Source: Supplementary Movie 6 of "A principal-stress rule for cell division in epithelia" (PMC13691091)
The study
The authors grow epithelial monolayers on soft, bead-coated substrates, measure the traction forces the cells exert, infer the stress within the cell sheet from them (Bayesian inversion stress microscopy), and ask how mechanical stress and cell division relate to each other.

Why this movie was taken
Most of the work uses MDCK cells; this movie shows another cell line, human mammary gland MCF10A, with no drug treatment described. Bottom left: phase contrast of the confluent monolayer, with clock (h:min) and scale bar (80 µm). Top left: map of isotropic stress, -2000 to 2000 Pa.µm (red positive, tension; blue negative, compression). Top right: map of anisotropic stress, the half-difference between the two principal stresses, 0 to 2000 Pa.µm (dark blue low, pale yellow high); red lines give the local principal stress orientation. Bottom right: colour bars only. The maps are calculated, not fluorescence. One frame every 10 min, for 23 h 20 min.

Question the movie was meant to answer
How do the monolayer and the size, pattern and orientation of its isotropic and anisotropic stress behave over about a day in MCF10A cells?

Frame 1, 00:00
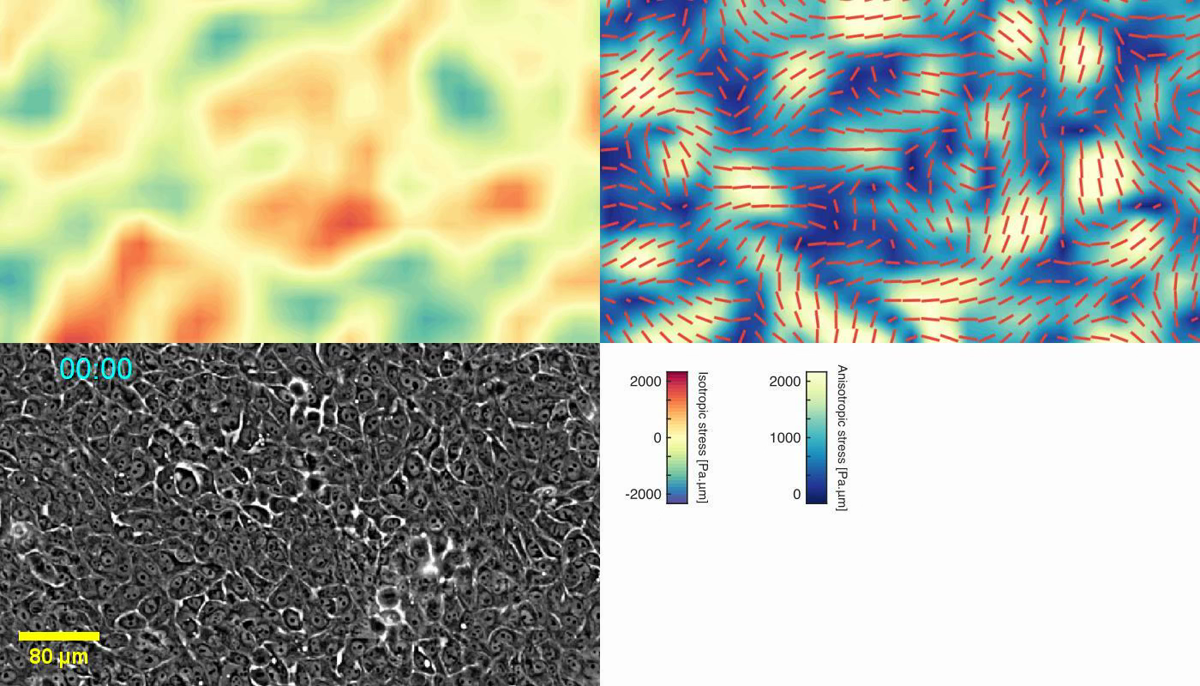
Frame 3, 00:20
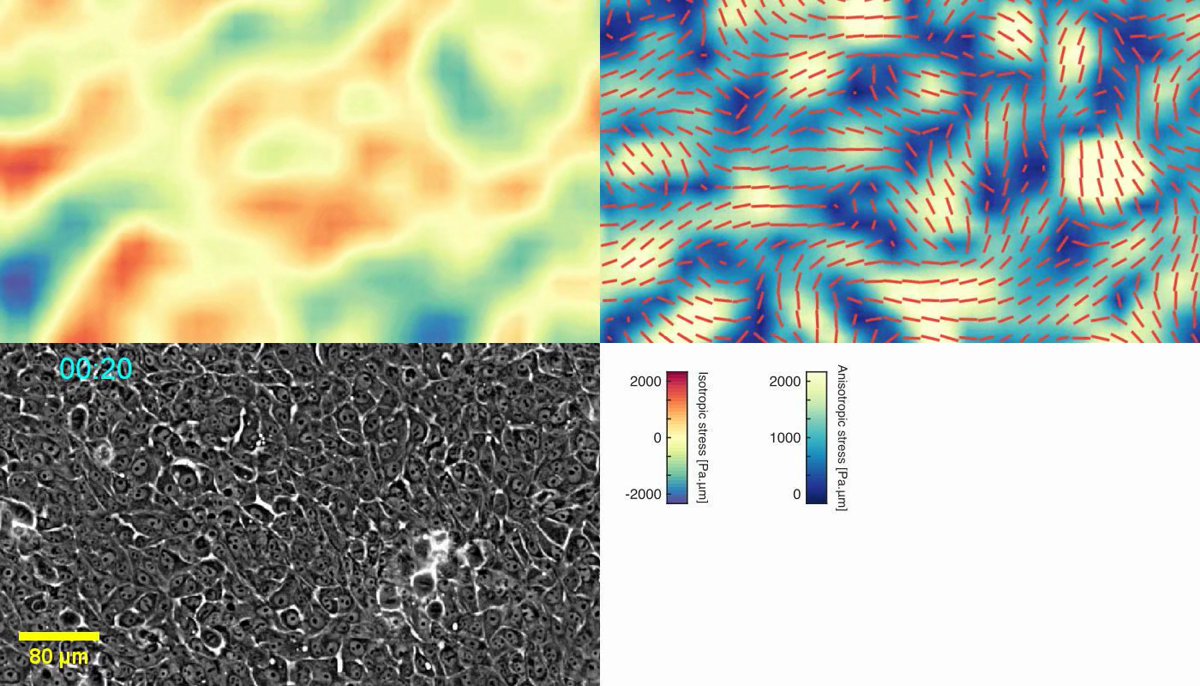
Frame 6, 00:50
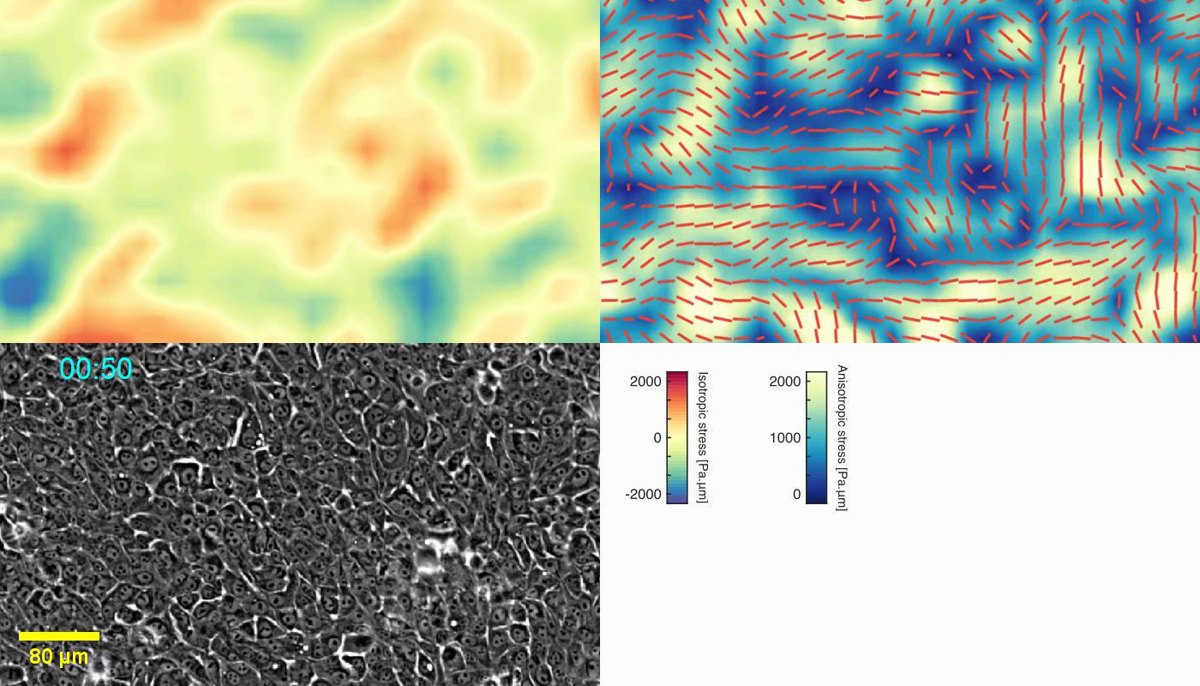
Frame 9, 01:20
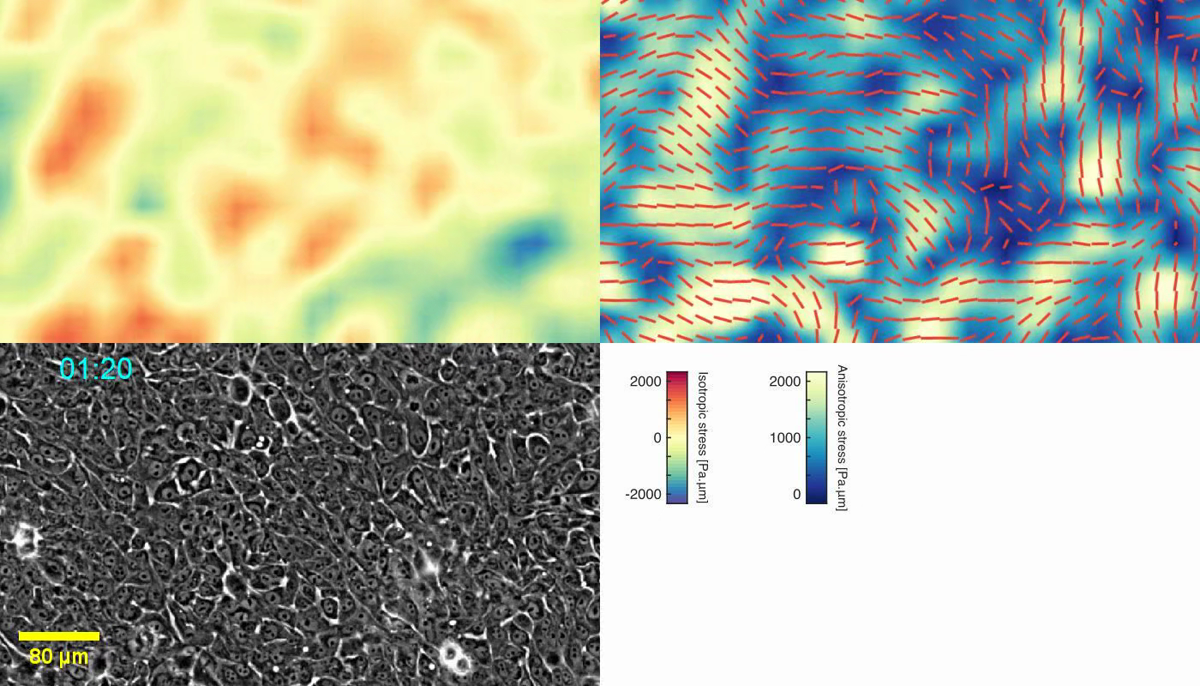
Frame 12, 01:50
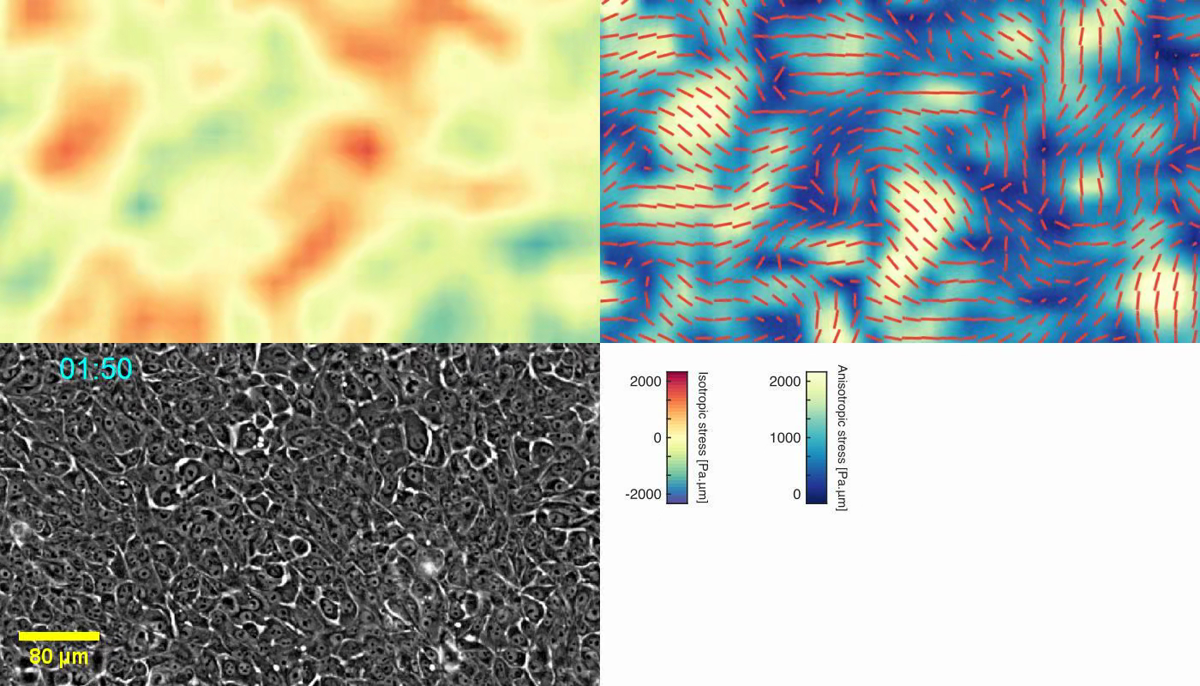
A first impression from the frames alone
Isotropic stress dips briefly at division sites just after the split. Earlier measurement on this movie put division sites near the field average 20 min before the split. They were about 140 Pa.µm lower 10-20 min after it (70% of 85 sites), and the dip was largely gone by 30-60 min. The 02:30 example goes from mildly tensile (about 400-500 Pa.µm) to near neutral. Mitotic cells are known to round, remodel adhesions and respread. Inference: the dividing cell stops carrying load, or its daughters push on neighbours as they respread, so division itself reshapes local stress. The dip is far smaller than the ±1000-2000 Pa.µm domain swings, so averaging across divisions is needed to see it.

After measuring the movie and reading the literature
Sheet tension dips where a cell splits
Where a cell splits in two, the patch of cell sheet around it on average loses tension for up to about an hour; this was seen in all three cell types measured, but the authors already plot it in their supplement.

When an MCF10A cell divides, the patch of sheet around it on average loses tension for a while. I scored divisions afresh from the phase images, without looking at stress, and then read the decoded stress map at each site. In 105 clear divisions, stress relative to the field mean was near zero 20 min before the split and 141±36 Pa.µm below it 10 min after. The paired change was -147±31; 70% of the 105 fell and 30% did not. Random places, or the same places at shuffled times, gave a spread of 25 around zero. Sites matched for earlier stress did not show the drop, though in the lower two thirds the excess is only about 2 standard errors.

The averaged drop is a round spot centred on the division, half gone 30-35 µm away, with no direction along the division axis. Three parts of the description need changing. From an earlier baseline the dip is about 100-123, because stress rises a little just before the split. It is still present at 60 min and gone by about 80. And where stress was already lowest, the raw change is only -21±45. The 02:30 example ends in compression, but one trace is weak evidence.

The other two movies with stress maps give a larger drop: -520±92 in N/TERT1 (94% of 49) and -317±47 in MDCK (91% of 23). Those two lack matched controls, and MDCK divisions were hard to score.

What is seen is a fall in inferred stress, placed and timed to the division. That division causes it is very likely. How is untested: raw traction, beads and blocked cytokinesis were not available. In MCF10A little has changed in the last frame before the split, which suggests that rounding alone is not enough; in N/TERT1 part of the fall is already there by then. Lost pulling by the rounded cell and pushing by the daughters remain open.

The finding is already in the source paper. Supplementary Fig. S13b plots isotropic stress around dividing MCF10A cells against random positions, falling from about +125 to +25 in 354 divisions; S13a shows N/TERT1. The text and the Fig. 4 caption cover MDCK and say that cytokinesis generates compression; Fig. 4 itself could not be viewed. An earlier endothelial study modelled division as a local tension decrease. Left over are a matched control, the spot's size, and recovery by 80 min. A difference in recovery time between cell lines is the only unplotted lead, and with one movie per line it is weak.

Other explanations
1. Regression to the mean or drift: sites were picked by shape, not stress; shuffled nulls (three movies) and matched sites (MCF10A only) do not give it. MCF10A under 2%; N/TERT1 and MDCK not tested with matched sites, and their sites start tensile (about +170 and +255), so part of their size could come from this.
2. Optical artefact of the rounded cell on bead tracking: should peak in rounding and end at the split. MCF10A and MDCK fall mostly after it; N/TERT1 partly before. Beads not available. About 5%.
3. Stress inference prior and smoothing: can set amplitude and width, not the timing. Not testable from the movies, not excluded for size.
4. Extrusions scored as divisions: not counted separately; adding 24 doubtful events makes the effect slightly weaker (-129 against -147), so they do not create it.
5. Only loss of load by the rounded cell, no push: about 0.4-0.5 as the main cause. The mean staying negative after the daughters flatten is weak evidence against it.

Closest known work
Nearest: PMC13691091 (source, opened): same cells, same quantity, same direction, similar size, more divisions. Left as new: only a stress-matched control, the spot's width in MCF10A, and recovery by about 80 min, all from one movie.
PMC4268690 (Rossen 2014, opened): endothelial sheet contracts toward the site before cytokinesis and expands after, modelled as a local pressure increase, i.e. tension decrease. Same idea; stress was modelled, not measured.
PMC4696517 (opened): rounding MDCK cells push outward on micropillars. Pushing, but during rounding and in another assay.
PMC3585344 (limits of monolayer stress microscopy; abstract only).

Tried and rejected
Dipole along the division axis in isotropic stress: none (-3±15). Stress along the axis -172±46, across -60±45, difference -112±73, not significant. Division axis against principal stress in MCF10A: mean cos2 0.02-0.11 (SE 0.07) near the split, no clear alignment in this movie; my orientation reading was not validated. Anisotropic stress falls 77±30 at MCF10A sites, but on a drifting baseline. The dark-ring detector worked poorly in MDCK, so a bright-gap detector was added; 23 events, timing to about 10 min. First 40 frames of MCF10A alone too noisy (-217±100, n=23). One first attempt at the axis analysis returned no output and was rerun as a check.

